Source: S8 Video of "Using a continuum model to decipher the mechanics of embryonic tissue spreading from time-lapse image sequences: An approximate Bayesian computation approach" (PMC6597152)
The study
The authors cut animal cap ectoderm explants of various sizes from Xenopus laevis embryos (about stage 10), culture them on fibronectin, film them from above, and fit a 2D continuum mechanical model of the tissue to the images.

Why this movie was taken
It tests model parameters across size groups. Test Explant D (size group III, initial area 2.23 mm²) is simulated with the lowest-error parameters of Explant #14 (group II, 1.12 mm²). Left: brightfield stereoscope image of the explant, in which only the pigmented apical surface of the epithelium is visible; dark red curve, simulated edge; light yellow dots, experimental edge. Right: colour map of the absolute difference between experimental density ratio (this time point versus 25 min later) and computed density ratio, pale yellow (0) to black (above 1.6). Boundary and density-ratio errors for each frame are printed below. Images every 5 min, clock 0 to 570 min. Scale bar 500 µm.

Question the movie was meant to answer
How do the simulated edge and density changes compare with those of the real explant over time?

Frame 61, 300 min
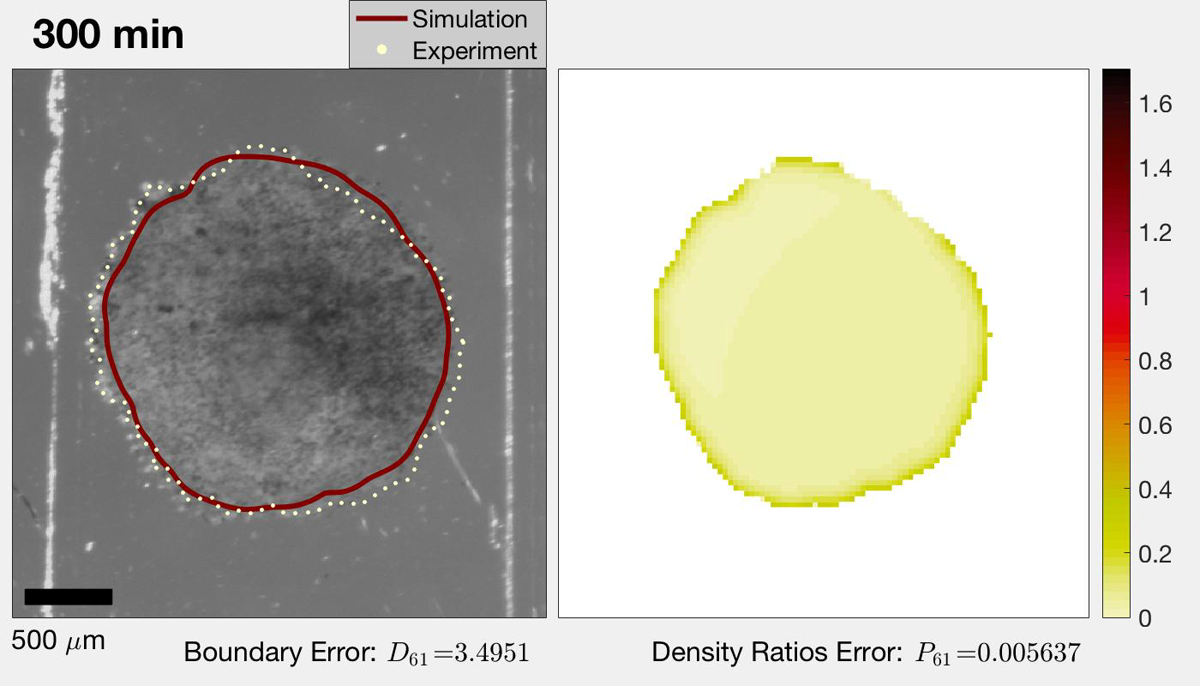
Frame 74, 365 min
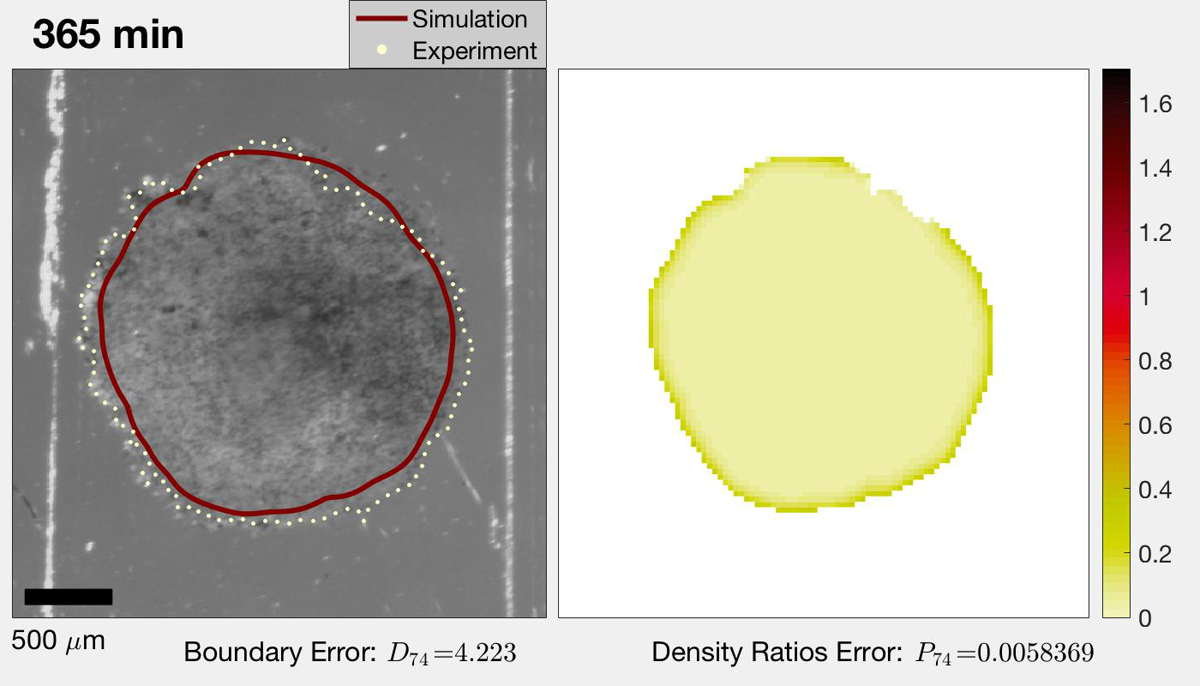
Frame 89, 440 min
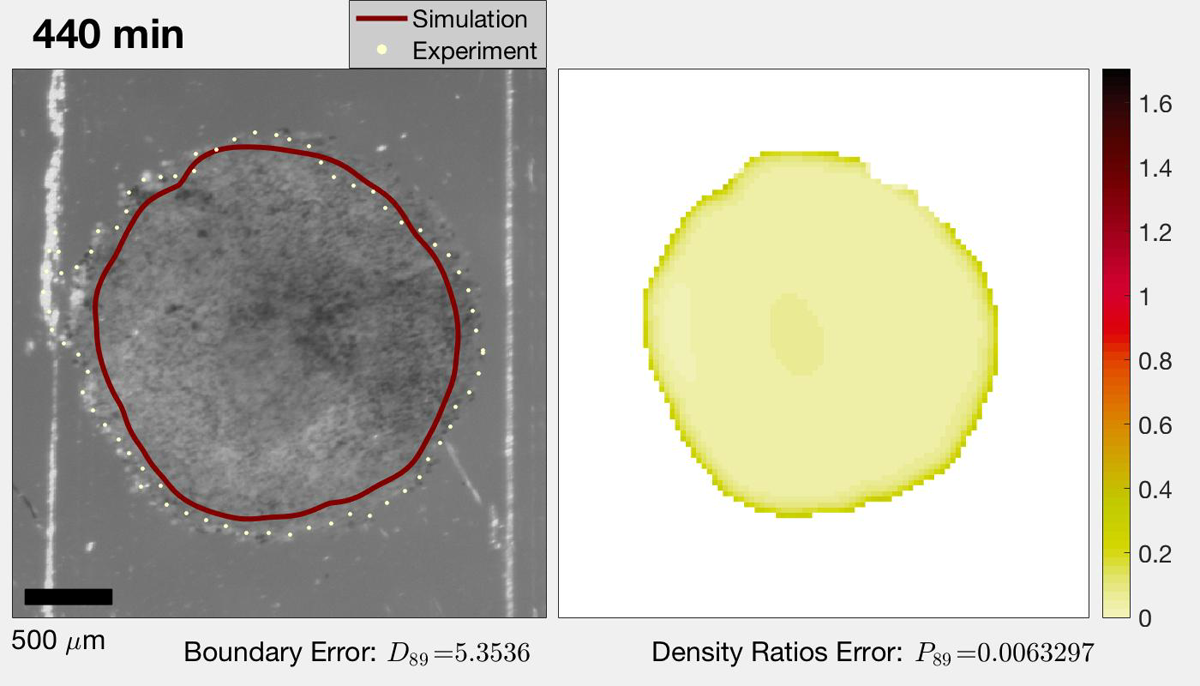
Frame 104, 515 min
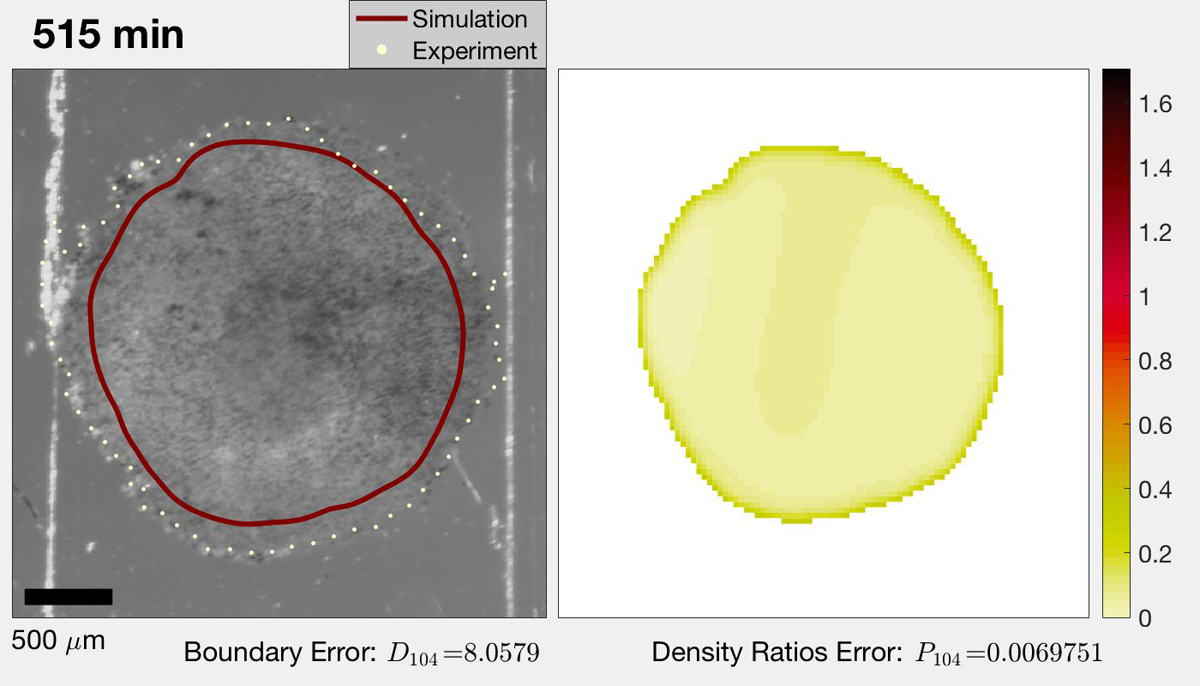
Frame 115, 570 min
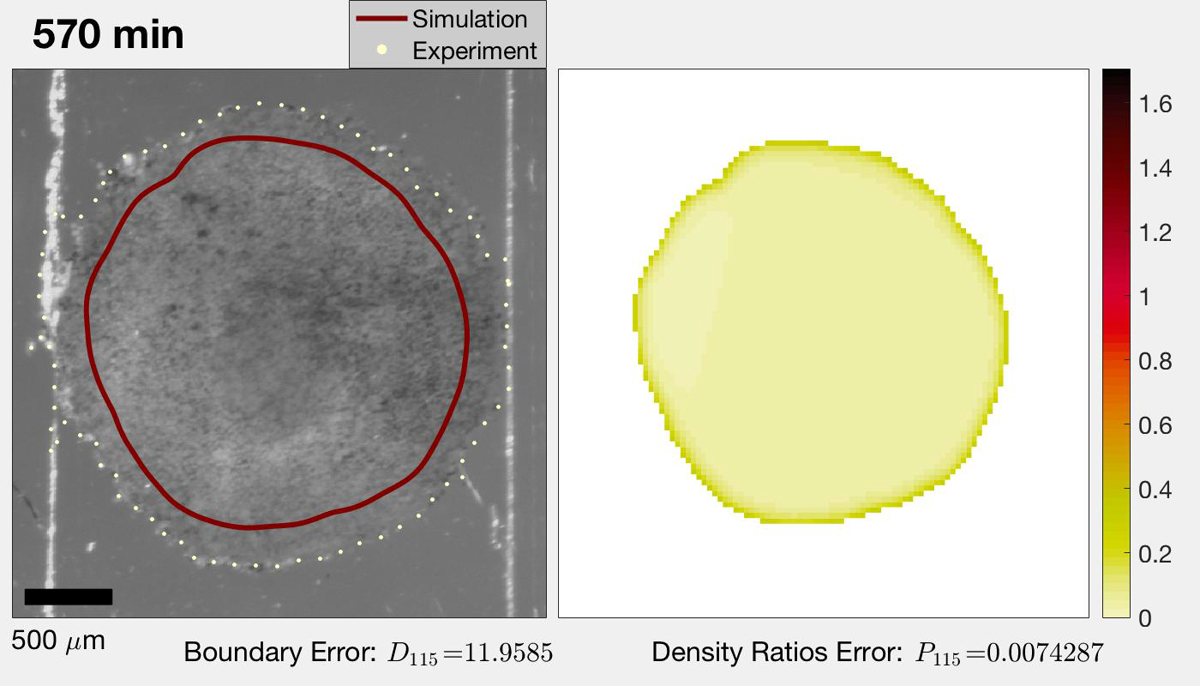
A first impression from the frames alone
Interior stretching speeds up as the sheet thins instead of tapering off. Seen: pigment texture in the middle expands by about 3% in area per 25 min near 200 min and about 4.5% by 365 to 440 min. The dark patch goes from about 2.5% to 6%, and no plateau appears by 570 min. Knowledge: a passive elastic sheet pulled by constant edge forces should slow as restoring tension builds, and Xenopus embryos add little or no tissue volume at these stages, so a roughly 2.4-fold area gain implies strong thinning. Inference: the late tissue may be softening, pulling harder, or adding area from within by deep-cell intercalation on a developmental clock. A fixed-parameter model could not reproduce such a change, which may be why two borrowed parameter sets fail alike.

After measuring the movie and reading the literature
Spreading frog skin pauses, then speeds up again
In 5 of 6 spreading pieces of frog embryo skin the middle stretches faster late than in a slow spell around 150-250 min, but in the featured piece this is a return to its early rate followed by steady stretching, not a continuing speed-up.

The cause cannot be tested here: no movie gives thickness, traction, stiffness or blocked intercalation. Continuing acceleration, as first described, is not what this explant does.

I tracked pigment through Test Explant D as a material patch. Relative area gain per 25 min began at 3.4-4.0%, fell to about 2.8% between 125 and 175 min, returned to about 3.9% by 300 min and stayed near 4.0% to 550 min. The slope after 300 min is indistinguishable from zero. The recovery is secure: late exceeds middle by 1.11 points (0.75 to 1.44). Late against start is not (+0.38, -0.07 to 0.81). The tissue slows, regains its rate and then stretches steadily. Substrate marks show no zoom across the lighting changes, and imposed warps of 2-6% are recovered.

The dark patch exaggerates the pattern, rising from 2.0-2.5% to 5.4%, but peaks at 300-350 min and falls back near 4%. Part of the event is a lagging region catching up.

Among five other explants, four are faster late than in the middle period, and three (Test C, Explants 14 and 1) show both dip and recovery. Explant 17 accelerates without a significant early dip. Explant 8 slows and does not recover; tests of the tracker succeed there, and its spreading is mainly peripheral. With Test D, the count is 5 of 6 for late over middle and 4 of 6 for dip and recovery. Time windows were chosen after seeing the curves, and Test C and Explant 14 may share a session.

The simulated edge in this movie slows in relative terms from 2.7 to 1.9% per 25 min after its first transient, so this fixed-parameter fit misses the regained speed. That excludes a passive elastic sheet of this kind only. Steady late stretching fits a viscous or yielding sheet, and the early phase may be recovery from cutting and attachment. Softening, stronger traction, thinning and intercalation all remain inference. The size-matched parameter set lags as well at 9.5 h (Fig 4D), so borrowed parameters are not the whole cause.

The paper plots convex edge-area curves (Fig 1C), reduces them to slopes, and suggests time-varying parameters. S3 Fig and S1 File give no strain-rate time course. Radial intercalation is an established contributor to ectoderm expansion (PMC4865533). New here is only the interior rate through time, including exceptions. The deposited set of 59 explants, with z-sections and blocked intercalation, would decide.

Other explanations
1. Recovery from cutting and attachment, then ordinary steady viscous spreading, about 45% as contributor (compatible with the best reading). For: early transient; edge stalls about 2 h in Test C and Explant 14; Test D flat after 300 min. Against: 4 of 5 others exceed their starting rate late.
2. Shared temperature or session, about 20%, inferred. For: Test C and Explant 14 look alike and have nearly the same curve, so may not be independent; the paper names room temperature as a possible influence. Not testable here.
3. Spatial redistribution, about 30% as contributor. For: Test D's dark patch goes 2.0 to 5.4 to about 4.1%; Explant 8 grows at its periphery. Against: the whole Test D interior also dips and recovers.
4. Illumination, drift, zoom or tracking artefact, under 3%: substrate and synthetic tests negative.
5. Continuing acceleration with thinning, as worded: rejected for Test D after about 325 min.

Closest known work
Nearest: PMC6597152 (opened), same explants: convex area curves, late model lag, suggested time-varying parameters. Left as new: interior strain rate through time, with its slow spell, later recovery in some explants and the two exceptions. PMC4865533 (Szabo 2016, passages opened): C3a-driven radial intercalation is needed for most blastocoel-roof expansion; a plausible driver, but the passages read give no 10 h surface strain-rate course on fibronectin. PMC8270640: search abstract only, stretch and apical area in multiciliated cells. Five searches found no such time course; classic epiboly kinematics (Keller 1980) was not read, so absence is weakly tested.

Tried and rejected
Illumination step, drift, zoom, frame interval. Pinned tracking in Explant 8. Edge outline as measure of Test D growth: dots cut inside tissue from frame 61 and jump after 500 min. Dark patch faster through 570 min: it peaks at 300-350. My own first statement that Explant 17 dips and recovers: its dip is within error. First batch run gave no output and was repeated as checks. S1 and S7 movies could not be shown and were not used.

